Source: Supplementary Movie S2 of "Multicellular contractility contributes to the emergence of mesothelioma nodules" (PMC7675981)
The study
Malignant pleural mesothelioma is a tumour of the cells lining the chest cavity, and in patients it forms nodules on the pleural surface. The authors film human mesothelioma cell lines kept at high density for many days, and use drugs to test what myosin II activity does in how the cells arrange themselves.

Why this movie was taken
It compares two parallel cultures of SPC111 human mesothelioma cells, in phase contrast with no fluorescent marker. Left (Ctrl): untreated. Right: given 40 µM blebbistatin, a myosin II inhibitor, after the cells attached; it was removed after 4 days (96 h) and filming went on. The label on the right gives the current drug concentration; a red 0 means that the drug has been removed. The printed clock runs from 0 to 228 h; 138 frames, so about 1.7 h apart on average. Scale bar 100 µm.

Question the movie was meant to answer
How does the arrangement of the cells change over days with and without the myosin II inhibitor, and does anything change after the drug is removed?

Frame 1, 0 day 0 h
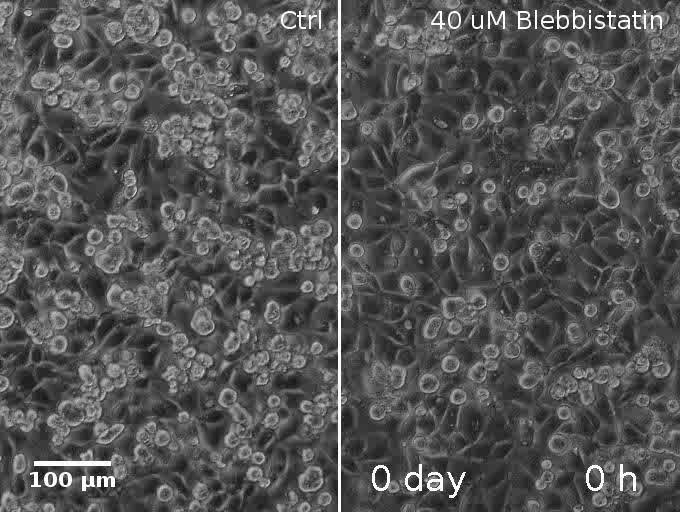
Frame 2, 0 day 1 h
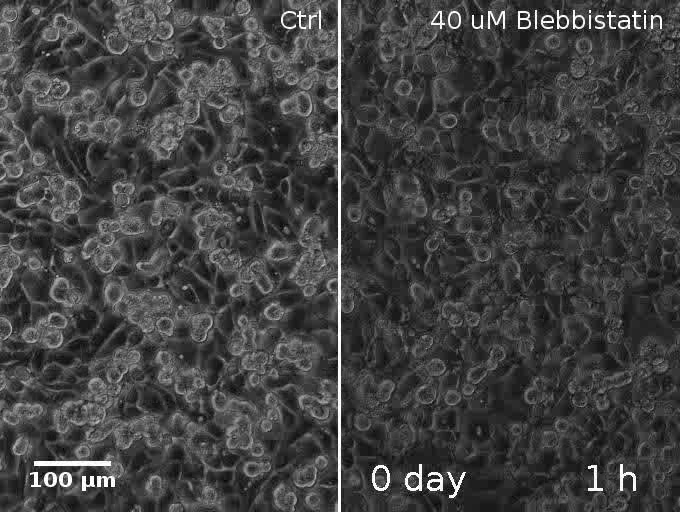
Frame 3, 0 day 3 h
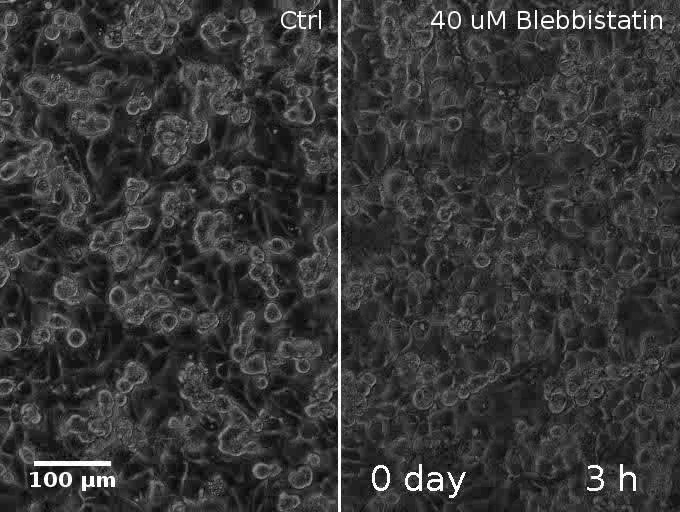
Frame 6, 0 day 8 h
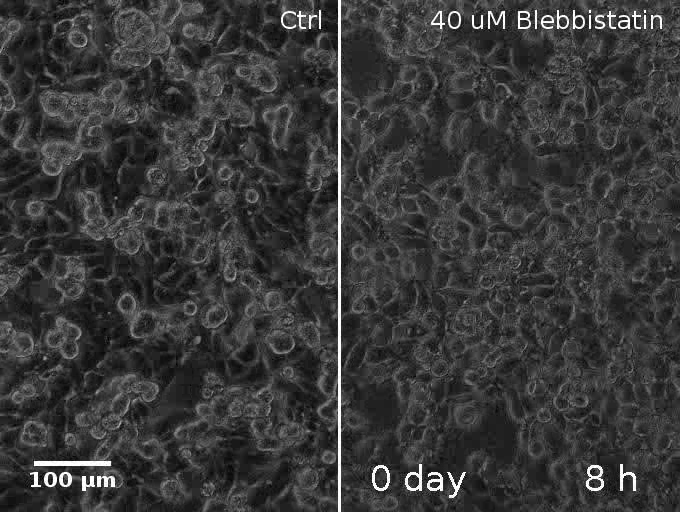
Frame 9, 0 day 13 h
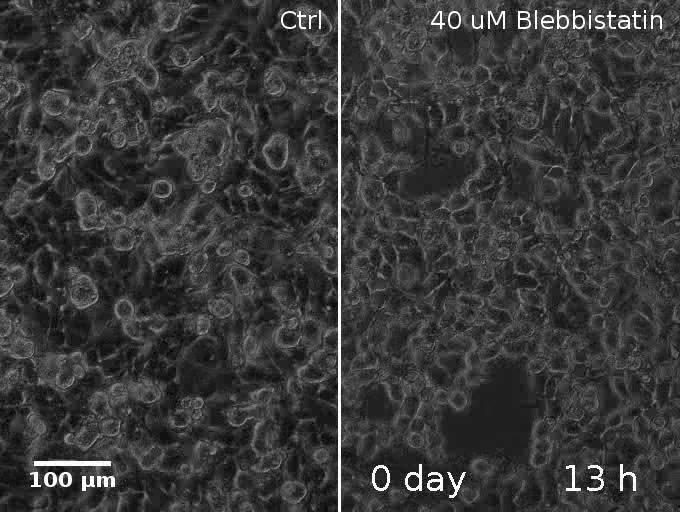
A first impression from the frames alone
The fastest large opening of the movie happens while myosin II is inhibited. Frames: a small smooth patch at 8 h becomes a sharply bounded gap roughly 100 µm across by 11 h and holds to 13 h. The untreated layer shows no comparable gap then, and its own basin takes about 5 h to gain about 60 µm (86-91 h). Established: blebbistatin blocks myosin II force and weakens stress fibres and tension-dependent adhesions. Inference: the layer may open by dewetting, in which weakened substrate adhesion and retained cell-cell cohesion let cells fall back without motor pulling. Residual contractility or a lower starting cell number could do the same. If it is dewetting, myosin II may normally keep the young sheet intact and only later shape its holes.

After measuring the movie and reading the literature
Holes come and go under myosin inhibitor
In the one filmed field given a drug that blocks the cell's contractile motor, a sheet of mesothelioma cells opened rounded smooth areas up to about 0.1 mm wide at five sites within two days and then filled them again; the cause was not tested.

Two tests the causal claim needs could not be run: replicate blebbistatin fields at matched density, and any readout of adhesion or force. A third, coherent outward motion, came out non-specific. The cause is therefore untested.

The opening itself is real. In the single treated field, a smooth area in the lower part of the layer grows from 1716 µm² at 8 h to 8534 µm² at 11 h, about 100 µm across, without drift, and shrinks after 15 h. It is the largest two-frame gain of new smooth area in Movie S2, 6896 µm² against 2927 for the best post-washout hole. A coarser detector gives about 3900 µm² for the control basin, but also equally large one-frame jumps in the post-washout hole when thin cells stop bridging it, so I do not call it the fastest edge. It is not the largest hole (10,843 µm² at frame 93).

It belongs to a longer episode. Over 0-45 h, patches above 2000 µm² appear at five sites in 21 of 28 frames of the treated field, and at one site in 4 of 28 of its control, where the patch is crossed by faint cells. Patches above 5000 µm² occur in 1 of 1 treated and 0 of 5 untreated fields, two of those weak because of tracer dots; a hit in S4 was low-contrast cells. The treated gaps have mostly refilled by about 50 h with drug still present.

The best reading, about 50%, is compaction of recently attached cells plus a smaller cell surplus. Texture scale falls within 3 h of drug (5.06 to 3.92 µm) and not in the control, and the treated field starts with fewer round stacked cells (218 against 317 blobs). Against it, texture changes hours before the gap and stays low after closure. The paper's Fig. S5 shows that the same dose on a day 2-3 layer leaves it covered, so inhibition alone is not enough.

Dewetting stays possible at about 25%. Outward motion near the gap beat random centres, but the control has equally strong outward centres. A thin cell cover cannot be excluded, because coding flattened the interior.

The paper links cell-free areas to contractility, and its legend mentions rounded-up cells; no passage or figure I looked at reports these openings. The nearest work opened, PMC13370384, already shows high-dose blebbistatin disrupting epithelial contacts. What is left is a larger, refilling, one-field case.

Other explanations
(1) Dewetting (weakened substrate adhesion with cohesion kept), the first reader's idea, about 25%. FOR: outward ring motion 2.7, 3.9, 7.1 µm per frame over frames 5-8, above the 97.5% null of random centres. AGAINST: a search over all centres found equal or larger outward motion in the control (6.46, 5.85 µm) and elsewhere in the treated panel, the gap's 5.12 being only sixth, so the needed test came out non-specific. Lone round cells stay inside later gaps. Blebbistatin and Y27632 prevent active dewetting of RAS-transformed MCF10A sheets, though that is the contractile kind.
(2) Lower cell supply alone, ordinary loosening without a drug effect, about 10%. FOR: fewer blobs at 0 h; the control opens one smaller patch at 20-25 h. AGAINST: the treated texture change; the frame 1 layer looks continuous.
(3) Residual contractility, about 8%. FOR: Fig. S5k, about 5%/h left under drug. AGAINST: that measure does not separate contraction from cell-free area growth; no tense rim seen.
(4) Thin cell cover or video coding, about 7%. FOR: interior flat to SD 0.75 grey levels, detail erased; the detector did mark low-contrast cells as smooth in S4. AGAINST: halo-edged border persists and moves over 5 frames; later gaps show lone cells and fine dark lines.

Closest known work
Nearest: PMC13370384 (passages read; 2026 preprint): 50 µM blebbistatin disrupts MDCK contacts, with rounded cell edges and almost no actin bundles; 10 µM does not. Same: similar dose, rounding, lost continuity. Differs: MDCK islands, 1 h, contact-scale gaps. Left as new: multi-site, ~100 µm openings in a mesothelioma layer that refill with the drug still present, seen in one field.
PMC4320108 (passages read): blebbistatin cuts lamellipodia and barrier resistance in endothelial sheets; minutes, no large holes in passages read.
PMC8514103 (passages read): blebbistatin prevents active dewetting of RAS-transformed sheets; opposite direction.
PMC13469578 (abstract opening only): holes driven by active stress.
PMC7675981 (source): contractility-driven cell-free areas.

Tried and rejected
Drift: 0.0 px in the treated panel. Repeated frames: smallest frame difference about 13 grey levels. Flow divergence as proof of coherent retraction: looked positive, failed against the all-centres control search. Template matching of frame 2 in frame 1 scored 0.14, so cells cannot be followed across the first interval. 'Largest opening': rejected. Smooth-area detector undercounts the cell-lined control basin; a coarser one finds it. The S4 hit at frames 1-3: low-contrast cells beside the tracer grid, not a hole. Compaction as a full cause: the texture change precedes the gap and outlasts it. The zero-crossing texture scale was too noisy to use (treated 16.9, 20.8, 14.3 µm at frames 1-3).

